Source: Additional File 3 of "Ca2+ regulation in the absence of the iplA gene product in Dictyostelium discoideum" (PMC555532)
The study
The authors compare wild type Dictyostelium amoebae (strain Ax2) with an iplA- mutant, disrupted in a gene resembling the IP3 receptors of higher eukaryotes. They study calcium fluxes, and how disturbing calcium affects motility, chemotaxis and development.

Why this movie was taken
It is one of three movies of spontaneous (basal) motility, the others being in plain H5 buffer and in EGTA. Here cells were preincubated with 10 mM CaCl2 for 80 min, from about 4 to 5.3 h after induction of development, and filmed with the CaCl2 still present; no chemoattractant source is described. Two panels side by side, labelled in the frames: wild type (Wt) left, iplA- right, both marked 10 mM Ca2+. The images are grey transmitted light (apparently phase contrast; the paper does not say), with no fluorescent marker. One image every 15 s for 20 min, 81 frames. Scale bars 20 µm.

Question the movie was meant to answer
How do cell shape, pseudopod extension and movement look in wild type and iplA- amoebae kept in high external calcium?

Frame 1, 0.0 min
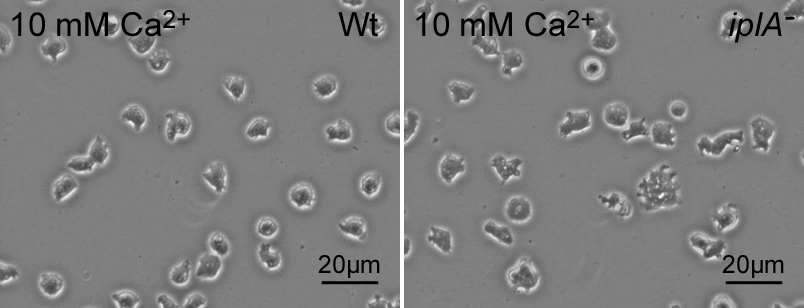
These are single Dictyostelium amoebae, starved for about five hours and becoming competent to aggregate. Such a cell normally crawls by polymerising actin into pseudopods at its front while myosin II contracts the rear and suppresses side protrusions. Cytosolic Ca2+ can tune this contractility, and it depends on entry across the plasma membrane, release from stores, and pumping back out or into stores. IplA resembles an IP3 receptor, and in other work its loss abolishes the Ca2+ influx evoked by chemoattractants. With 10 mM Ca2+ outside and no attractant source described, the experiment asks how cells with and without IplA shape themselves and move on their own.

At the start, wild-type cells are mostly compact, about 8–10 µm across, rounded or wedge-shaped with a short point or a small ruffled edge; few are elongated. Many iplA- cells look flatter and more irregular, with knobs on several sides, and one is stretched to about 15 µm, although a few are spherical. The largest, about 15 µm wide, bears stubby projections around much of its margin and is full of granules or vesicles; it may be a multinucleate cell or a tight cluster. Shape alone cannot yet tell whether these projections drive movement.

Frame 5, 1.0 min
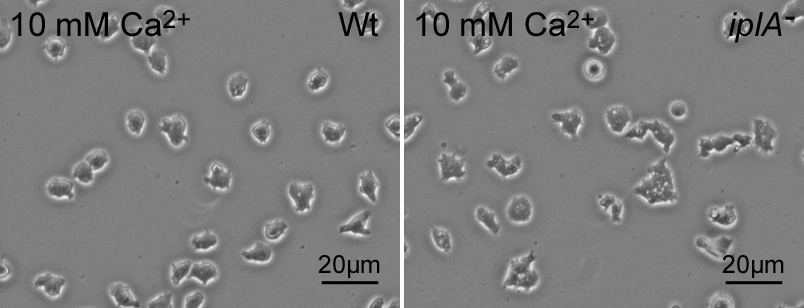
Both strains remodel their cortex faster than they travel, so actin-driven protrusion is active but not yet held in one direction. In wild type, a nearly round cell puts out points on opposite sides within 15 s, becomes three-cornered by 0.5 min, and has barely shifted by 1 min. Two wild-type neighbours touch and then part as the lower one extends a tapered process away from the other. The faster wild-type cells shift about 3–5 µm, while many others only reshape.

The iplA- cells also extend and retract, so protrusion in high Ca2+ does not require IplA. The long cell stretches until it meets its neighbour, while two or three spherical cells stay almost inert. The giant granular body draws its knobbly margin into a triangle as one unit, which favours a single, probably multinucleate cell over a loose cluster. Competing pseudopods with weak rear contraction could explain the poor progress, but Ca2+ itself is not measured here.

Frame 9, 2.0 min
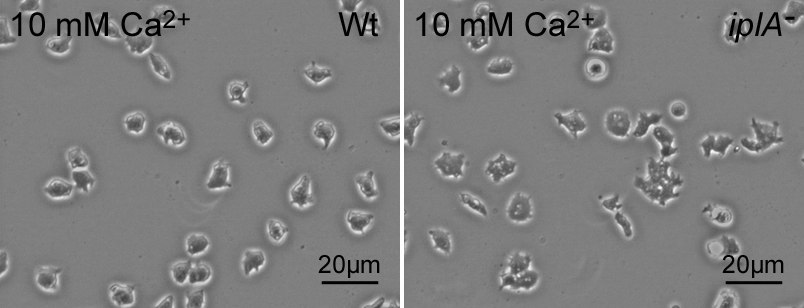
Both strains keep protruding without settling on one front, but the mutant cells now also stretch and come apart. In wild type, pseudopods are made and withdrawn within 15–30 s. The upper cell of the touching trio pushes out a lobe, flattens along its neighbour, then gathers itself up about 7 µm away, a full protrude-and-retract cycle. The middle cell grows points on its free side yet hardly advances, and another narrows into a spindle almost in place.

In iplA-, the long body no longer looks continuous: its middle thins and a gap opens, leaving a short piece and a lobe on the neighbour. The arched cell beside the giant likewise resolves into two bodies, so the "long cell" may have been two cells end to end. Tearing by opposed traction is possible, but nuclei are not visible. A dumbbell cell instead draws into one compact body, showing that necks can be reversible. The giant cell loses its triangular shape and regrows knobs all round, so its cortex stays unpolarised.

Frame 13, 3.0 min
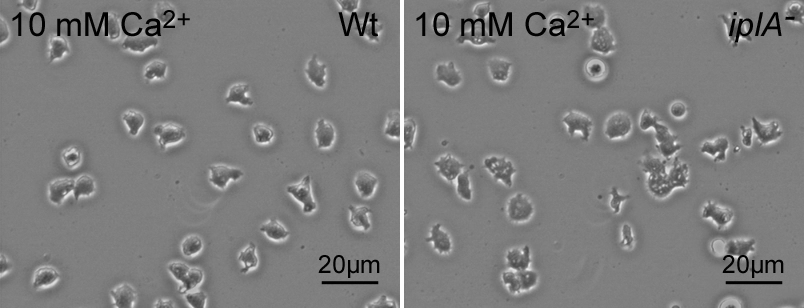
Some iplA- cells now generate enough opposed traction to sever thin connections. Near the giant cell, two small mutant bodies pull in opposite directions until the strand joining them breaks between 2.5 and 2.8 min; the lobe on the large cell also separates as a small body. This resembles traction-driven fission, though parting of adherent cells remains possible without visible nuclei. The arched pair instead rejoins through a narrow contact.

The giant cell deepens one cleft into two lobes. Its lower margin becomes smooth while knobs persist along the upper and side edges, so it is no longer unpolarised. Probably the cortex contracts below as actin protrusion continues above, but fission has not occurred.

One spindle-shaped iplA- cell glides steadily about 7 µm to a neighbour, so directed movement is possible without IplA. Most wild-type cells still reshape in place: the trio's upper cell rounds up and loses contact, and the central cell swings its extension sideways.

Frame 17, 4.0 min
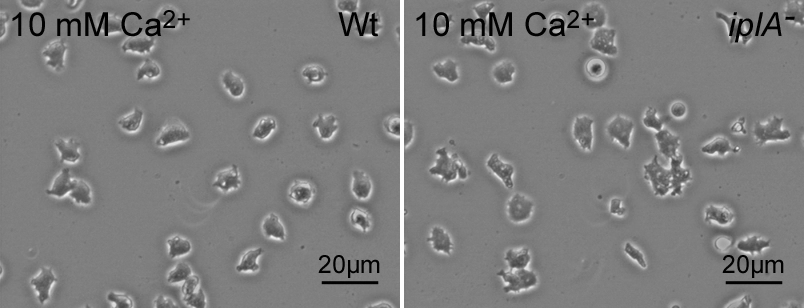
Protrusion and withdrawal still outpace locomotion in most cells of both strains, and the giant mutant cell's polarity proves short-lived. Its smooth lower edge regrows knobs from 3.5 min, so actin-driven protrusion resumes there and any local contractile bias was transient. The cleft persists without dividing the cell. One lobe extends an arm onto the lower body of the arched pair, while the junction within that pair narrows again; the contacts keep changing, though fusion cannot be judged.

The two small bodies severed at 2.8 min now behave differently. The lower one becomes a slender runner and crawls about 7 µm further away, whereas the upper, star-shaped one withdraws its processes and stays. Each half therefore keeps a working cortex, and one polarises at once, without IplA. Probably the broken link left the runner with a single dominant front.

In wild type, a three-cornered cell retracts into a sphere by 3.8 min, probably through cortical contraction and weakened adhesion. The trio's upper cell does the reverse, respreading toward its neighbours, so rounding is reversible. A few others shift 3–4 µm.

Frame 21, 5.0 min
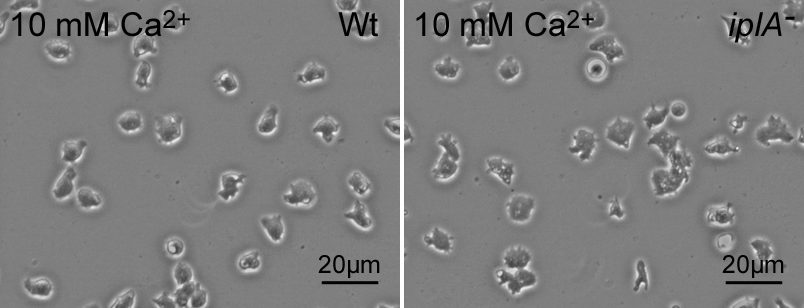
The giant iplA- cell is now pulling itself into two masses, so the cleft that seemed static is a growing constriction. From about 4.5 min its upper lobe shifts away along the lower body of the arched pair while the other lobe stays behind. By 5.0 min a waist joins them and the lower and outer margins have smoothed again. Probably one lobe's actin-driven traction works against the other's grip, with cortical contraction tightening the edges; fission is not complete. The arched pair's own narrow junction has parted by 4.5 min.

The slender iplA- cell advances another 7 µm or so, turning slightly and forking at its leading end by 5.0 min. It still moves persistently without IplA, but may now have competing pseudopods.

Wild-type cells mostly cycle between rounding and respreading. One rounds up by 4.5 min and stays so, while a rounded cell spreads into a ruffled shape and another stretches into a spindle, then broadens. The trio's middle cell elongates toward the upper cell and releases the lower one.

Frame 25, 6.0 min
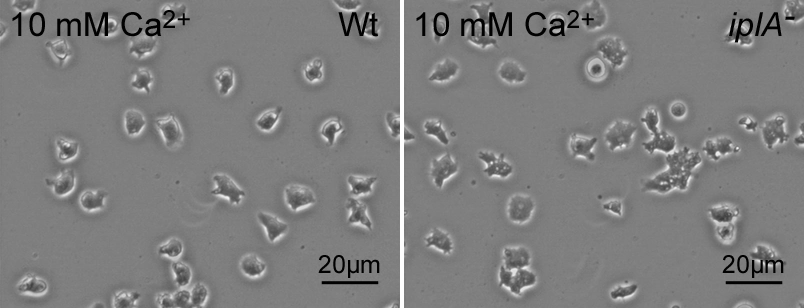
Protrusion and contraction keep reworking the giant iplA- cell, but its division has stalled: the waist has become a broad, granule-filled bridge, so the constriction is not advancing steadily as I suggested. From 5.2 min its upper lobe sends out an arm that thickens toward a neighbour, then shortens into the lobe by 6.0 min. The other lobe meanwhile draws into a smoother-edged point on the opposite side. Probably several actin-driven fronts compete in one large cortex. The arched pair rejoins through a thin neck by 5.5 min, while a separate curved pair stretches and parts between 5.8 and 6.0 min.

The slender mutant cell loses its fork, shortens, turns and re-elongates, shifting about 8 µm. Rival fronts can therefore be resolved without IplA.

In wild type, the central cell rounds up by 5.2 min, then respreads to about 12 µm, and a sphere above the lower cluster flattens and extends. The trio is now fully separated, yet most cells travel little.

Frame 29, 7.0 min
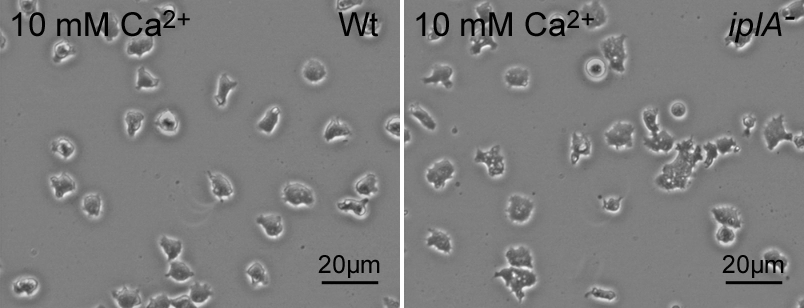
The giant iplA- cell is gathering its mass back together, so its two lobes still share one working cortex, which weakens the case for imminent fission. Its drawn-out lower lobe withdraws by about 6.5 min, probably by cortical contraction, leaving a stouter body. The upper lobe touches the smaller chain neighbour at 6.5 min, but by 7.0 min a gap opens between them. On the neighbour's near side a dark, granule-poor bent arm now stands out behind a cleft, so the neighbour may itself be coming apart.

The slender mutant cell advances another 7–8 µm, and a knobby iplA- cell becomes a smoother rod, shifting about 7 µm. Thus a second mutant cell can suppress side projections and move as a polarised body without IplA.

In wild type, a large spread cell collapses into a sphere by 6.5 min, and the elongated central cell also shortens. Two other neighbours are bridged by a thin process that withdraws by 7.0 min. One cell trades a downward extension for a broad, ruffled edge, redirecting protrusion with little travel.

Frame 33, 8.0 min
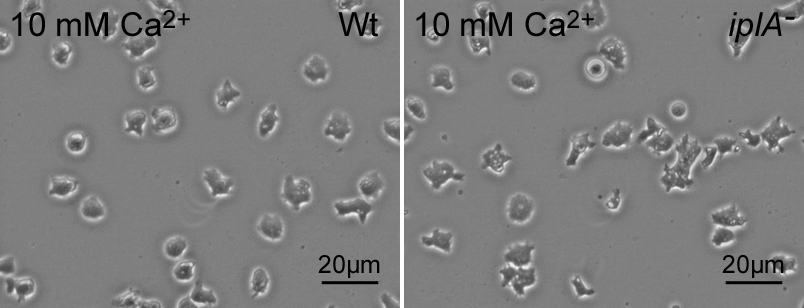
Many wild-type cells begin to lose height and spread over the same minute, which suggests a partly shared shift toward adhesion rather than purely private switching. Several widen into flat, short-pointed forms with vesicles becoming visible, and their bright refractile rims shrink by 8.0 min. A few lag: one compact cell flattens at 7.2 min but then pulls into a sphere by 7.8 min, ending about 5 µm away, and a domed cell is only starting to spread beside its wedge-shaped neighbour. Probably cortical tension falls in most cells while these exceptions still contract; a common signal is possible but nothing here reports it.

The two rod-shaped iplA- cells do not keep their form: one becomes knobby and then compact, while the other shifts about 7 µm but bends sharply. Polarity without IplA is therefore possible but unstable here. The giant cell narrows again between its lobes and regrows points below, so its recovery was temporary. The bent arm of its small neighbour becomes a smooth crescent set off from both cells by bright gaps, with only its tip touching. A rounded mutant cell respreads against its partner within 15 s, whereas two spheres stay inert.

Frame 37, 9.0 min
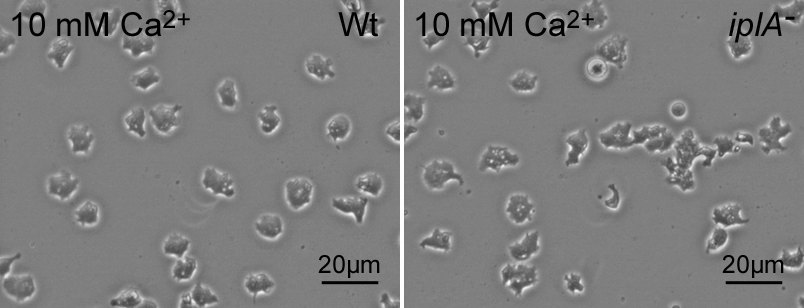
Wild-type cells complete a collective switch from contracted to adherent without gaining much direction. From about 6.8 to 9.0 min, 19 of 20 followed cells lose bright rim and 17 enlarge their footprint, by a median of about 17%, while background dust stays equally sharp, so focus does not explain it. A sphere loses its height and grows short points by 9.0 min. In the close pair, the domed cell flattens until bright vesicles become visible and pushes out a narrow process, while its partner tapers into a wedge. Probably cortical tension falls and actin-driven spreading takes over. In other work starving cells relay cAMP pulses every 6–7 min (PMC12824319), so a shared pulse is one possible cause, but cAMP is not seen here. The iplA- cells show no comparable shared change.

Among iplA- cells, a many-pointed cell gathers into a rounder body with one hooked process, while a curved cell contracts into a small star. The granular cell beside the giant closes its gap with the next cell by 9.0 min. The giant keeps its waist, and the dark crescent shed beside its other neighbour now presses against the giant and still touches that neighbour. Contact or fusion cannot be distinguished.

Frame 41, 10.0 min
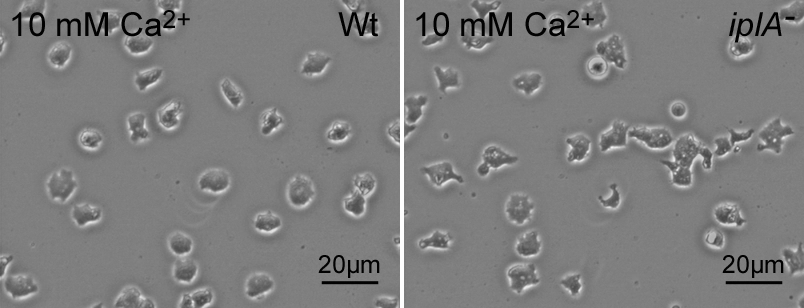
Wild-type cells start to leave their shared flat state one by one, contracting faster than they rebuild a front. One flat, many-pointed cell first smooths its margin, then draws into a sphere between 9.2 and 9.5 min; by 10.0 min it has only a small bulge and has shifted about 3 µm. Its neighbour in the close pair also shrinks its footprint and thickens, while the partner spreads a forked end and the gap between them widens. Such abrupt rounding probably reflects cortical contraction with loss of adhesion. Others stay flat, and the central cell just loses its knobs and becomes a smooth oval, so the return is less coordinated than the spreading was.

Among iplA- cells, a round cell with a hooked tail spreads into a wedge, another draws out a necked lobe, and the lower partner of a pair rounds up and separates. The small dark body stays pressed to the giant as a gap opens to the neighbour it came from, so it has changed partners, probably as a separate adherent cell or fragment. The giant's own lower lobe becomes smaller and more compact, but fission remains incomplete.

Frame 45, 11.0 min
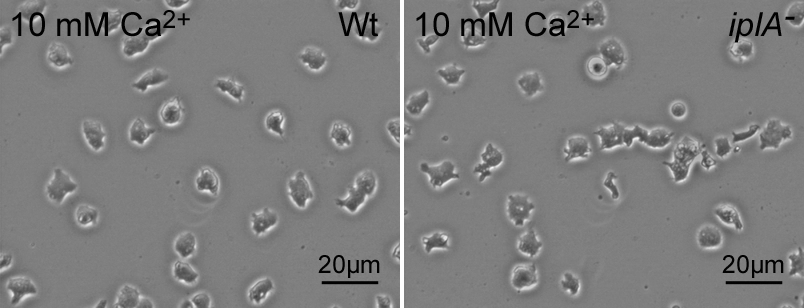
The small dark body at the giant iplA- cell's side is working loose, while the giant itself gathers in. By 11.0 min this body, which came off the chain neighbour, is held to the giant by at most a thread. Meanwhile the giant's two lobes lose some of their waist and draw into one tapering wedge, so the deep cleft was again temporary. Probably cortical contraction gathers the main mass while the small body grips the substrate on its own. The granular neighbour on the other side instead pinches into two bodies joined by a neck, and its far end closes the gap to the next cell; fusion cannot be judged.

A domed iplA- cell spreads into a flat disc by about 10.5 min, so rapid respreading does not require IplA. The crescent-shaped cell straightens almost in place.

In wild type, one sphere respreads into an oval while the central cell and another round up. The touching pair on the right trades its narrow neck for a broad contact and lengthens to about 17 µm. Cells in both strains still mostly reshape without travelling.

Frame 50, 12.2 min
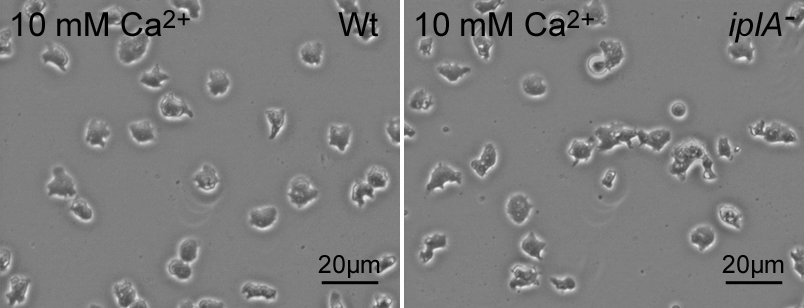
The small dark body stays with the giant iplA- cell and behaves like a cell in its own right. Its thin link survives while it puts out several points by 11.5 min and then lengthens. By 12.2 min the giant arches over and a stouter bridge seems to join them; overlap and true cytoplasmic continuity look alike here. Probably the small body has its own actin-driven protrusions and grip, and contraction does not break the contact.

The granular neighbour keeps its two bodies joined through a narrow neck. Elsewhere, a slender iplA- cell reaches a larger one and forms an elongated pair by 12.0 min, while a spread cell extends around its inert spherical partner. Adhesion is clear, but neither fusion nor engulfment is.

In wild type, one domed cell flattens to about 12 µm by 11.5 min, and the central cell also spreads. The long right-hand pair shortens and its junction narrows again by 12.2 min, so broad contact was temporary. Most cells in both strains still reshape more than they travel.

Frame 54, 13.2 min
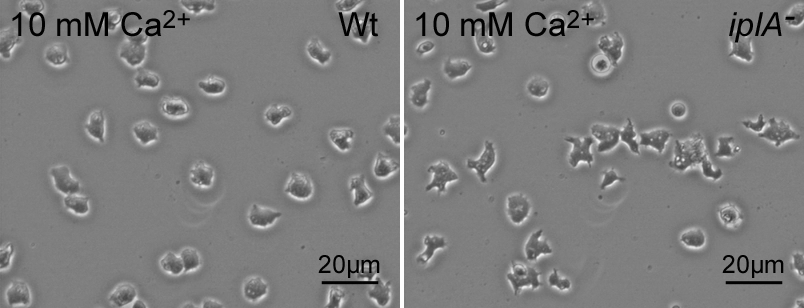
Wild-type cells mostly use their contacts and protrusions to rearrange locally. The right-hand pair separates by 12.8 min: the upper cell pushes a process away from its partner while the lower one sends up a narrow extension, then becomes hourglass-shaped with two opposed ends, probably rival fronts. An elongated cell gathers into a compact round body by 13.0 min, and a tapered one withdraws its tail while shifting only 3–4 µm. The touching pair below swings from end-to-end to side-by-side without parting.

Several iplA- contacts also loosen. The granular neighbour of the giant resolves into a rounded body and a star-shaped one, so any remaining link is narrow; two adherent cells or traction-driven fission remain possible. The slender cell thins its junction with its larger partner, and the cell wrapped around the inert sphere draws back, arguing against engulfment. The giant's arch shortens into a broad, spiky body, with the smooth dark body still against its edge. The cell that had flattened into a disc now glides about 4 µm as a compact oval, so a mutant can move smoothly with few projections.

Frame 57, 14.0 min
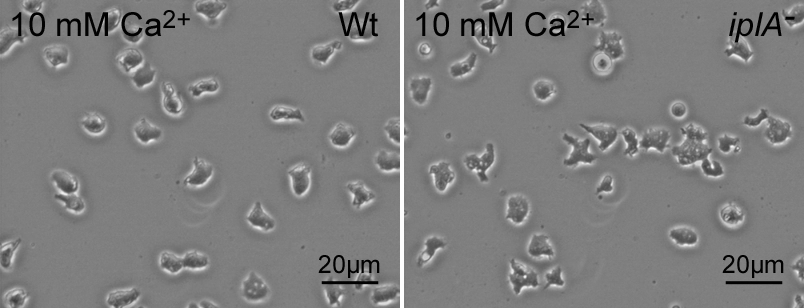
Wild-type cells are reorganising their fronts, but this still yields shape change more than travel. The oval upper cell raises a narrow process by 13.5 min and by 14.0 min is pear-shaped, with a rounded body behind a neck. The central cell loses its rounded form and curves into a crescent with two opposed points, probably competing protrusions around a contracting edge. A neighbour does the reverse, pulling a half-moon into a compact oval within 15 s. Another draws out into a rod almost in place. The side-by-side pair stretches end to end again, narrowing its junction without parting.

Several iplA- cells lose projections: a star-shaped cell smooths, and the spiky large cell beside its slender partner gathers into a rounder body. The gliding oval keeps its course for another 3.5 µm in 45 s behind a small leading point, so persistence is possible without IplA. The dark body beside the giant rounds into a smooth, compact lobe with a sharp boundary, which favours a separate adherent cell. In the chain, one cell tapers into a long point and a gap opens behind it, again suggesting reversible adhesion. The two spheres remain inert.

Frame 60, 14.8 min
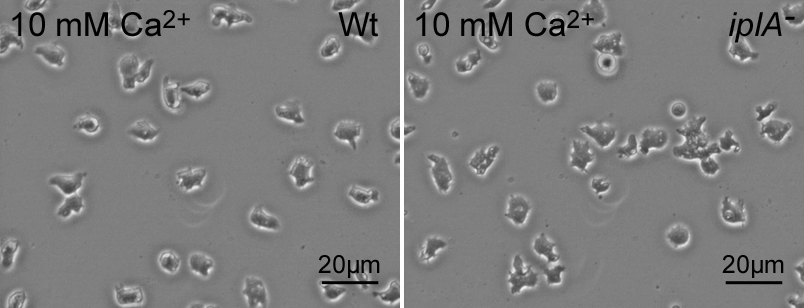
Wild-type cells keep adding fronts and swapping neighbours without gaining net direction. The lower pair finally parts by 14.5 min and both cells draw into compact bodies, so that contact was reversible. In the upper pair, one cell swings beside its partner and raises a narrow process, while the partner pushes a blunt lobe past it by 14.8 min. The pear-shaped cell elongates, then squares off while keeping its horn, as a tapered neighbour reaches it. The central crescent breaks into a many-pointed outline, probably because neither of its opposed fronts suppressed the other.

Among iplA- cells, an oval rounds up while a rounded one spreads and becomes angular, so both switches still work without IplA. The tapered chain cell loses its point as its neighbour gathers into a spiky body and withdraws. The giant regrows points above and extends a new arm from its base, which almost reaches the chain cell on that side by 14.8 min, while the smooth dark body still touches its lower edge. Its smoother phases have not lasted. Two other mutant cells become longer and more regular, but hardly travel.

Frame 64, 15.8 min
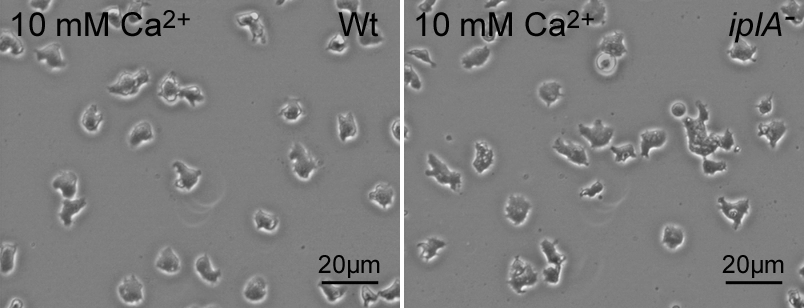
Wild-type cells briefly couple protrusion to rear withdrawal, but they do not hold the resulting axis. One stretches into a rod by 15.2 min, then gathers at its advancing end into a ruffled, compact body by 15.8 min. This gains about 6 µm, among the clearer crawling steps so far. Another withdraws its tail within 30 s, rounds up, then raises two horns as it narrows, probably because contraction removes one extension before new actin fronts compete. The central cell reduces its many points to a three-cornered shape almost in place.

The giant iplA- cell also resolves rival protrusions: its upper points give way to one long arm beside an inert sphere and its body narrows. Its basal arm meets the chain neighbour by 15.2 min in a broad contact, while the small dark body stretches away until only a thin thread holds it by 15.8 min. So the giant gains one partner as it loses another. A spiky cell on the other side of the chain smooths and elongates, shifting about 5 µm. Other mutant cells become more branched: a compact one grows three corners, and a long one adds a side knob. Below, two cells join end to end through a narrow waist; fusion cannot be judged.

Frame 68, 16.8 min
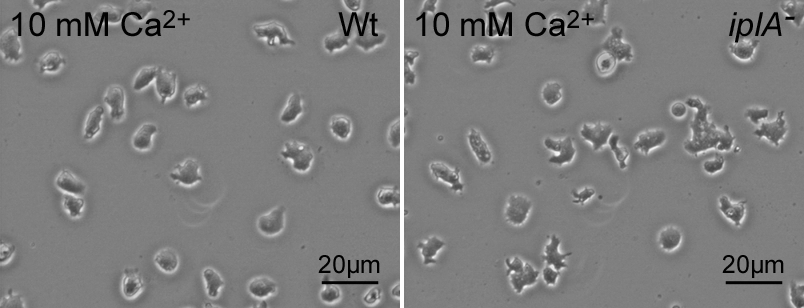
Wild-type cells exchange partners by pulling apart and re-contacting, and this brings some real displacement. The large elongated body proves to be an overlapping pair: a cleft opens by 16.2 min and they separate by 16.5 min. One cell moves about 7 µm away and tapers behind, while the other narrows and meets the next cell, which has let go of its own partner. Probably protrusion on the free sides, with adhesion to the substrate, overcomes weak cell–cell contacts. Other cells still only switch shape: one rounds up as a nearby sphere elongates, and the central cell broadens with opposed points.

In iplA-, a branched cell sheds its knobs and becomes a smooth ellipse about 12 µm long, but barely travels, so losing side projections does not by itself give locomotion. The thread to the small dark body breaks at about 16.0 min, and that body rounds up behind a clear gap. Since it came from a neighbour and kept its own texture, this looks like an adherent cell letting go rather than fission of the giant. The giant's base meanwhile closes up against the chain cell until no boundary shows by 16.8 min; tight overlap and fusion look alike here.

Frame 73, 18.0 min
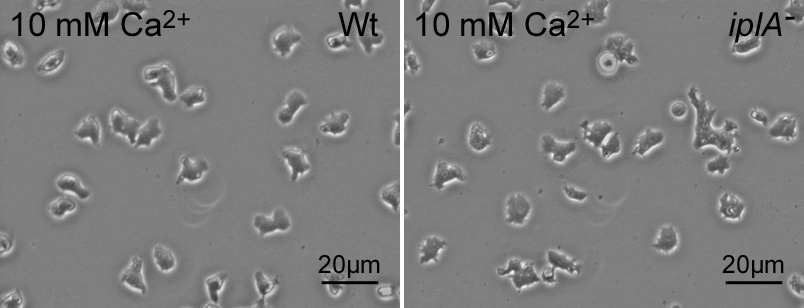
Wild-type cells are turning local protrusions into new contacts, still without a lasting front. A rod-shaped cell shortens into a small, many-pointed body by 17.2 min. Its neighbour first lengthens away from it, then sends out points sideways that meet those of the next cell by 17.8–18.0 min. The horned cell lays its mass out into a two-lobed rod almost in place, while a nearby sphere respreads and another long cell gathers up. Probably actin-driven spreading and cortical contraction alternate out of phase between these cells.

The smooth iplA- ellipse shortens into a rounder, granular body by 17.2 min, and a second elongated mutant cell also contracts and regrows spikes, so their streamlined shapes were unstable. Another rounded mutant cell regrows marginal points by 18.0 min. The giant narrows while lengthening its upper arm and adding side branches. The small body that had let go reaches back and touches its base at about 17.2–17.5 min, then stays close beneath it. Adhesion here is repeatedly made and broken, which fits two separate cells better than a dividing one, though membrane continuity is not visible.

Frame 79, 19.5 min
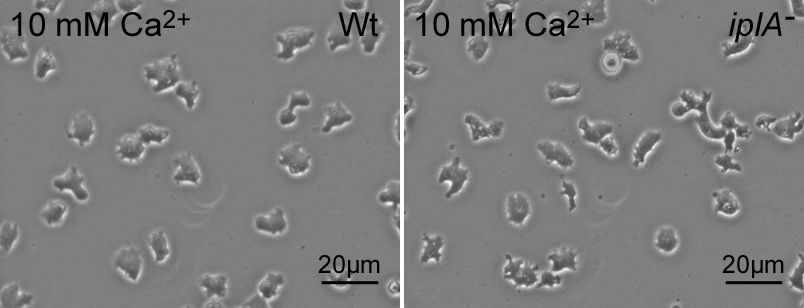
Wild-type cells now mostly shift toward the flat, adherent state, and one turns a protrusion into real displacement. In the left-hand pair, one cell pushes a lobe downward from 18.2 min, empties its old body into it by 19.0 min, then spreads into a spiky-edged disc about 8 µm away. Its partner thins but stays in contact. Probably rear contraction drives cytoplasm into the adherent lobe, but the new margin has points all round, so polarity is lost again. Other wild-type cells lose height and spread nearly in place, while the two-lobed rod grows a third arm. Bright rims across the wild-type field fall about as low as they did near 9 min, so this may be a second, looser collective spreading.

The giant iplA- cell draws its main body into a slender, curved trunk with a branched base, while its upper arm forks beside the inert sphere. From its base a narrow dark process drops toward the small body below, which keeps changing shape on its own. A rounded mutant cell opens into a V, and several others elongate with little travel, so shape change still outpaces locomotion without IplA.

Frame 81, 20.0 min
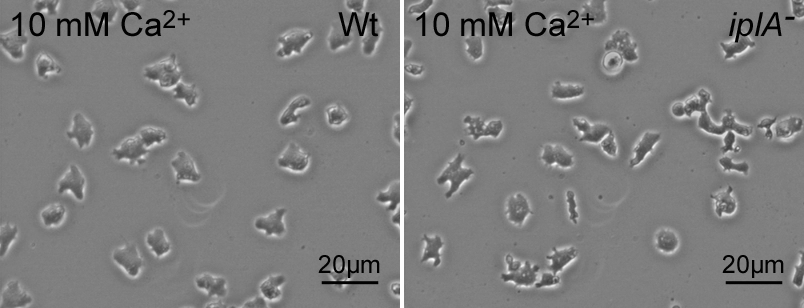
Wild-type cells switch back toward contraction in places, reversing part of the last interval's spreading. A flat, tapered cell draws into a small dome within 30 s with almost no travel, probably through cortical contraction and reduced adhesion. The three-armed cell retracts its lower arm and becomes triangular, while the spiky disc elongates beside its partner and broadens their contact.

The giant iplA- cell still holds together, but a neck sharpens between its forked upper end and trunk, and the process hanging from its base stops just short of the small body below. Probably adherent parts pull against one another; the neck has not broken. A small mutant body becomes a dumbbell, the V-shaped cell closes its cleft, and two others become straighter rods with little displacement.

The movie ends with both strains actively remodelling. Single cells followed for at least 10 min drift at a median of about 0.65 µm/min net in both strains. A few iplA- cells are exceptions, with two travelling about 20 µm on nearly straight paths. Basal protrusion, contraction and short-range persistence therefore do not require IplA.

